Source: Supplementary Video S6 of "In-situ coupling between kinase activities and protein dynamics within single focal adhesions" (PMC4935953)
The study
The authors target FRET biosensors for the kinases Src and FAK to focal adhesions (FAs) in MDA-MB-231 human breast cancer cells adhering to fibronectin-coated glass, and track kinase activity and FA dynamics in single FAs.

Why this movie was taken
It is the inhibitor experiment. A cell expressing the FAT-FAK biosensor is filmed before and after the FAK inhibitor PF228 (1 µM), added during imaging once spreading had stopped; a printed "PF228" label marks treatment. Both panels show the same part of the cell, with YPet biosensor fluorescence in grey and one representative FA colour-coded. Left ("Ratio"): the FA's average ECFP/FRET ratio, reporting FAK activity. Right ("Intensity"): the FA's total YPet intensity, used as a measure of FA assembly. Cold colours are low values, hot colours high. The colours are computed values, not dyes. Printed clock 0.0 to 54.4 min, 36 frames; even spacing is not stated. No scale bar is visible in the frames supplied.

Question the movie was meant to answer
Do FAK activity and the intensity of a single FA change after PF228 is added, and if so how?

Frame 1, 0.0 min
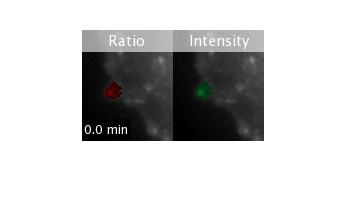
This breast cancer cell grips fibronectin through focal adhesions, where integrins bind the matrix outside and talin, paxillin and vinculin link them to actin inside. FAK docks in this layer through its FAT domain and, when integrins cluster, autophosphorylates and recruits Src. In other work this pair drives adhesion turnover, so FAK activity helps set whether an adhesion grows or comes apart. The biosensor borrows the FAT domain to sit at the same sites, and its ECFP/FRET ratio rises when FAK phosphorylates it. YPet intensity reports how much sensor has gathered there, a proxy for how much adhesion is assembled. PF228 blocks FAK's catalytic site, so the experiment asks whether losing kinase activity also changes the structure.

No PF228 label is present yet, so this is the untreated baseline. The tracked adhesion lies at the cell's edge, brightest toward its outer side, while other sensor-rich patches, probably also adhesions, lie along the margin and farther inside. Its ratio is at the hot end of the scale, so FAK is highly active relative to the range displayed, but its total intensity is only mid-scale. The adhesion is therefore signalling strongly with moderate sensor content; one frame cannot show whether it is growing, stable or shrinking.

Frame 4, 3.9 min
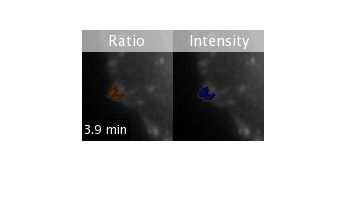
FAK stays strongly active while this adhesion slowly loses sensor and changes shape before any drug: no PF228 label has appeared. Total content steps down from mid-scale to near the bottom of the scale by 3.9 min, but that exaggerates the disassembly. Between 1.3 and 2.6 min the outline halves, shedding a dim inward shoulder whose own brightness barely changes in that step. The bright outer core fades more gently, by roughly a tenth by 3.9 min, while other sensor-rich patches persist nearby, so local loss is likelier than cell-wide bleaching. A second lobe meanwhile becomes distinct beside the core along the edge, so some recruitment probably accompanies the loss.

The ratio stays at the hot end through 2.6 min and drops only modestly, to a still-high value, by 3.9 min, so the FAK that remains is still active. High FAK activity while the core fades fits the role in turnover known from other work, but the timing alone cannot show that FAK drives the loss. Any later PF228 effect must be judged against this moving baseline.

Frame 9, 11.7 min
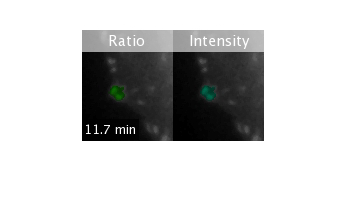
The adhesion stops losing material and rebuilds, still without PF228. Its sensor content bottoms out at 6.5 min, with the core still fading until then, and afterwards climbs, fastest between 7.8 and 9.1 min, to below mid-scale. The two lobes brighten, thicken and merge, probably through fresh recruitment of FAK-binding proteins such as paxillin to the surviving integrin core. By 11.7 min the outline also takes in a small neighbouring patch on the inward side, adding to the total. Several inner patches dim meanwhile, so a general rise in brightness is unlikely.

FAK activity falls sharply between 3.9 and 6.5 min, together with this last fading of the core. It then recovers to slightly above mid-range at 10.4 min and eases by 11.7 min. So the adhesion regrows with less FAK activity per sensor than it had at the outset. This fits high activity favouring turnover, although activity and content now mostly rise and fall together, so the relationship is not simply inverse. Large swings are evidently possible without the drug.

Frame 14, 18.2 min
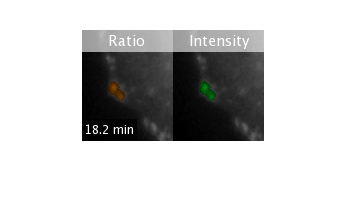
The adhesion dips and then reinforces, and FAK activity swings further than its content does, still with no PF228 label. Sensor content slips slightly until 14.3 min, partly because the outline drops the small inner arm, then rises to about mid-scale by 16.9 min and holds. The two lobes become a compact body stretched along the cell edge. From 14.3 to 16.9 min the footprint widens by about 30% and its mean brightness rises by about 20%, so the adhesion probably both spreads and packs in more FAK-binding sites. Some neighbouring patches look softer, so a slight focus shift could affect the total.

FAK activity falls to its lowest value so far by 14.3 min, then climbs to near the hot end by 16.9 min and stays there. Tension on a reinforced actin link could drive both rises: in mouse fibroblasts, force peaks precede FAK activation at single adhesions and the two oscillate over minutes [PMC12494029]. Force is not reported here.

Growth at high activity weakens my link between high activity and turnover: the two measures now rise together.

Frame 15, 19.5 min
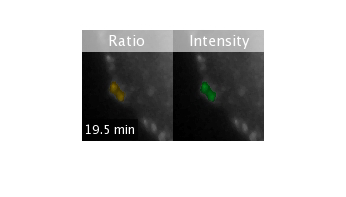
The adhesion holds its structure while FAK activity in it eases, still with no PF228 label. The ratio steps down from near the hot end to a still fairly high value within 1.3 min, but sensor content stays at about mid-scale and the two-lobed body keeps its place and outline along the cell edge. FAK-binding sites are therefore probably still occupied, with the balance of phosphorylation shifting slightly toward phosphatases on the sensor already there. Exchange of phosphorylated sensor for fresh, unphosphorylated copies would look the same.

One step of this size lies within the adhesion's earlier untreated swings, so it is not yet a trend. Marginal neighbours look crisper than at 18.2 min, which supports the slight focus shift suspected before; since the tracked content barely changes as they sharpen, its mid-scale level is probably not mainly a focus effect.

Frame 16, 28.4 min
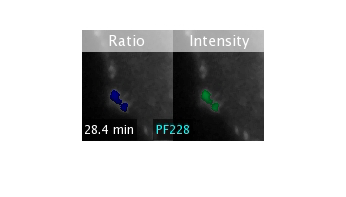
FAK activity in this adhesion collapses while its structure largely holds. PF228 is now present, and the ratio has gone from fairly high to the cold end of the scale, whereas sensor content stays near mid-scale, at most slightly lower. PF228 probably occupies FAK's catalytic site, so phosphatases strip the sensor without being opposed, or unphosphorylated copies replace it. The sensor can remain because its FAT domain docks without needing kinase activity.

The adhesion does remodel locally: its two lobes lie about a fifth farther apart along the cell edge, and the outlined bridge between them narrows to a thin neck. The bridge is hardly dimmer than before, so stretching, perhaps under actin tension, is likelier than a large local loss. The adhesion and its neighbours also shift together, which points to field movement rather than sliding.

The ratio also fell low at 14.3 min without drug, so persistence will be the better test of inhibition. This interval spans 8.9 min, so neither the moment of addition nor the speed of the fall can be read from it.

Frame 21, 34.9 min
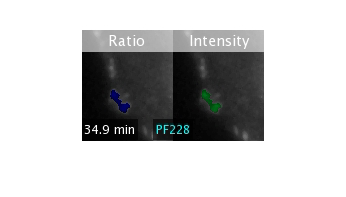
FAK activity stays low in this adhesion while the adhesion keeps its sensor content. The ratio sits at the cold end of the scale throughout these 6.5 min, whereas the untreated low at 14.3 min had reversed by 16.9 min. That persistence supports sustained block by PF228. The bottom of the scale need not mean zero activity, further decline below it would not show, and no vehicle control is visible here.

Sensor content edges up early, then holds near mid-scale, so docking sites for FAT, probably on paxillin, survive with little FAK activity. The adhesion is not static: its neck refills by 29.7 min, then the upper lobe gradually shrinks and dims while the lower lobe broadens, leaving a slender bridge again. Local loss at one end and recruitment at the other, perhaps following shifting actin tension, would balance the total. The neck can thus thin and refill within minutes without the adhesion splitting.

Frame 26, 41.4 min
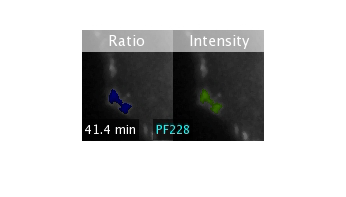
The adhesion gains material with FAK activity still at the floor of the scale, so in this adhesion growth does not require a high FAK signal. The ratio never leaves the cold end, now at least 13 min after it was first seen there. Sensor content stays near mid-scale until 40.1 min, creeping up slightly, then steps above it by 41.4 min.

The gain is concentrated in the upper lobe, whose footprint grows by about 40% over the interval as it spreads toward the cell's outer margin, while the lower lobe ends little larger. The bridge thickens briefly at 36.2 min, then stays slender. New FAT-binding sites are probably forming in the upper lobe, perhaps as paxillin joins freshly engaged integrins. Slower disassembly would also favour net gain: adhesions turn over more slowly when FAK is displaced from them in HeLa cells [PMC7791867]. The upper lobe's earlier shrinkage was therefore reversible, not steady loss at one end.

The content step rests on a single frame, and the outline widens with it, so it needs to persist before it counts as a response to PF228.

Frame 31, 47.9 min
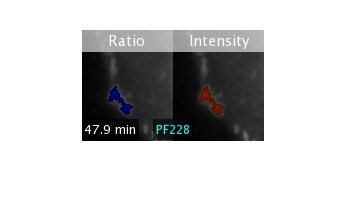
The adhesion keeps assembling while FAK stays inhibited. Sensor content steps up by 42.7 min, stays nearly level until 45.3 min, then climbs fastest to near the hot end by 47.9 min, above anything noted in the untreated period. The earlier rise at 41.4 min was therefore a real start. The ratio remains at the cold end, now for at least 19.5 min, so recovering FAK activity does not appear to drive the growth.

The upper lobe lengthens along the cell margin, the lower lobe broadens and the bridge fills in. The footprint grows by about a quarter while its mean brightness rises only about a tenth, so most of the gain looks like spread over new membrane, with some added density. The marginal neighbour does not brighten in parallel, which argues against a general signal rise. Without FAK–Src signalling, disassembly probably slows while recruitment continues, leaving a net gain. Longer residence of inhibited FAK sensor would look similar, and one adhesion without a vehicle control cannot separate these or prove that PF228 caused the growth.

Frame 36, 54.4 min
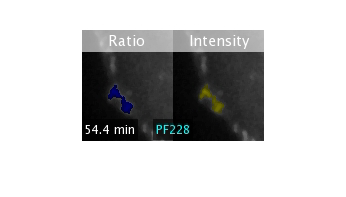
The adhesion stops growing and gives up much of its recent gain, although FAK stays inhibited. Sensor content peaks at the hot end at 49.2 min, eases slightly by 50.5 min, then falls in steps to somewhat above mid-scale by 54.4 min. The loss is concentrated in the upper lobe, the one that had grown most after its earlier shrinkage: it slims and dims while the lower lobe keeps its size, and the bridge between them narrows. Neighbouring adhesions do not fade as clearly, making cell-wide bleaching less likely, though the shrinking outline also lowers the total.

The ratio remains at the cold end, now for at least 26 min, so no detectable return of FAK activity accompanies this loss. Falling actin tension or integrin endocytosis could drive it, but neither is visible. My slowed-disassembly explanation for the growth is therefore weakened: material can still leave quickly. In this adhesion, FAK activity dropped persistently with PF228 present, whereas content held, rose and partly fell back, so structure and kinase activity became uncoupled.

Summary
Integrins in this breast cancer cell anchor it to fibronectin through focal adhesions, where FAK docks by its FAT domain and signals. The sensor's ratio reports FAK activity, and its total intensity approximates how much adhesion is assembled. Before drug, the tracked adhesion was dynamic. It began with high FAK activity and mid-scale content (0.0 min). Measured content fell to near the bottom of the scale by 3.9 min while activity stayed high, but much of that fall came as the outline shed a dim shoulder; the core itself faded more gently until 6.5 min, as activity dropped. The adhesion rebuilt to 11.7 min at mid-range activity. FAK activity fell to a low at 14.3 min, and by 16.9 min activity and content had both risen. With PF228 present at 28.4 min, activity was at the cold end of the scale and stayed there to 54.4 min. Content held near mid-scale until 40.1 min, climbed to a peak at 49.2 min, then fell partway back, ending above mid-scale. PF228 probably blocks catalysis while leaving FAT docking intact, so the adhesion kept remodelling with FAK activity at the floor of the scale.

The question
The movie answers partly. FAK activity fell after PF228: the ratio was fairly high at 19.5 min, at the cold end by 28.4 min, and did not recover through 54.4 min. The untreated low at 14.3 min reversed within about three minutes, so this persistence supports inhibition. A second cell in the study's whole-cell movie (Video S3) agrees: its ratio cooled by the first PF228-labelled frame and did not return to earlier values over the next 42 min. Intensity did not fall with activity. It was near mid-scale at 19.5 and 28.4 min, slightly higher at 41.4 min, near the hot end at 47.9–49.2 min, and still above mid-scale at 54.4 min. Whether PF228 caused that late gain is unclear, because untreated content also swung widely, only one adhesion is tracked, and no vehicle control is shown. In Video S7, which shows no drug label, another adhesion grew and began to shrink within 15 min, so such swings do not need the drug.

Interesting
First, FAK activity swung between high and low within minutes before drug, sometimes with content and sometimes not. This could reflect bursts of integrin clustering or tension; in mouse fibroblasts, traction force and FAK activity oscillate together at single adhesions [PMC12494029]. I am confident of the swings in the ratio, but not of their cause; sparse sensor could add noise. Imaging a non-phosphorylatable sensor and traction force together would test it.

Second, the content rise became visible at least 13 min after activity was first seen low, and came more from spread than from density. Slower turnover could let material accumulate; a higher dose of the same inhibitor slightly raised sensor intensity in mouse fibroblasts [PMC12494029]. The later loss, without returning FAK activity, weakens that. In Video S7, loss instead came as FAK activity rose. Confidence is low. Vehicle controls, many adhesions, an independent paxillin marker and FRAP would separate assembly from longer sensor residence.

Third, the compact adhesion became two lobes joined by a bridge along the cell edge. The spacing between the lobes roughly doubled from 14.3 to 49.2 min, while the bridge repeatedly thinned and refilled. Peripheral actin bundles might pull it into this shape. The shape change is clear, but it began before drug, so a PF228 effect is uncertain. Imaging actin while inhibiting myosin would test this.

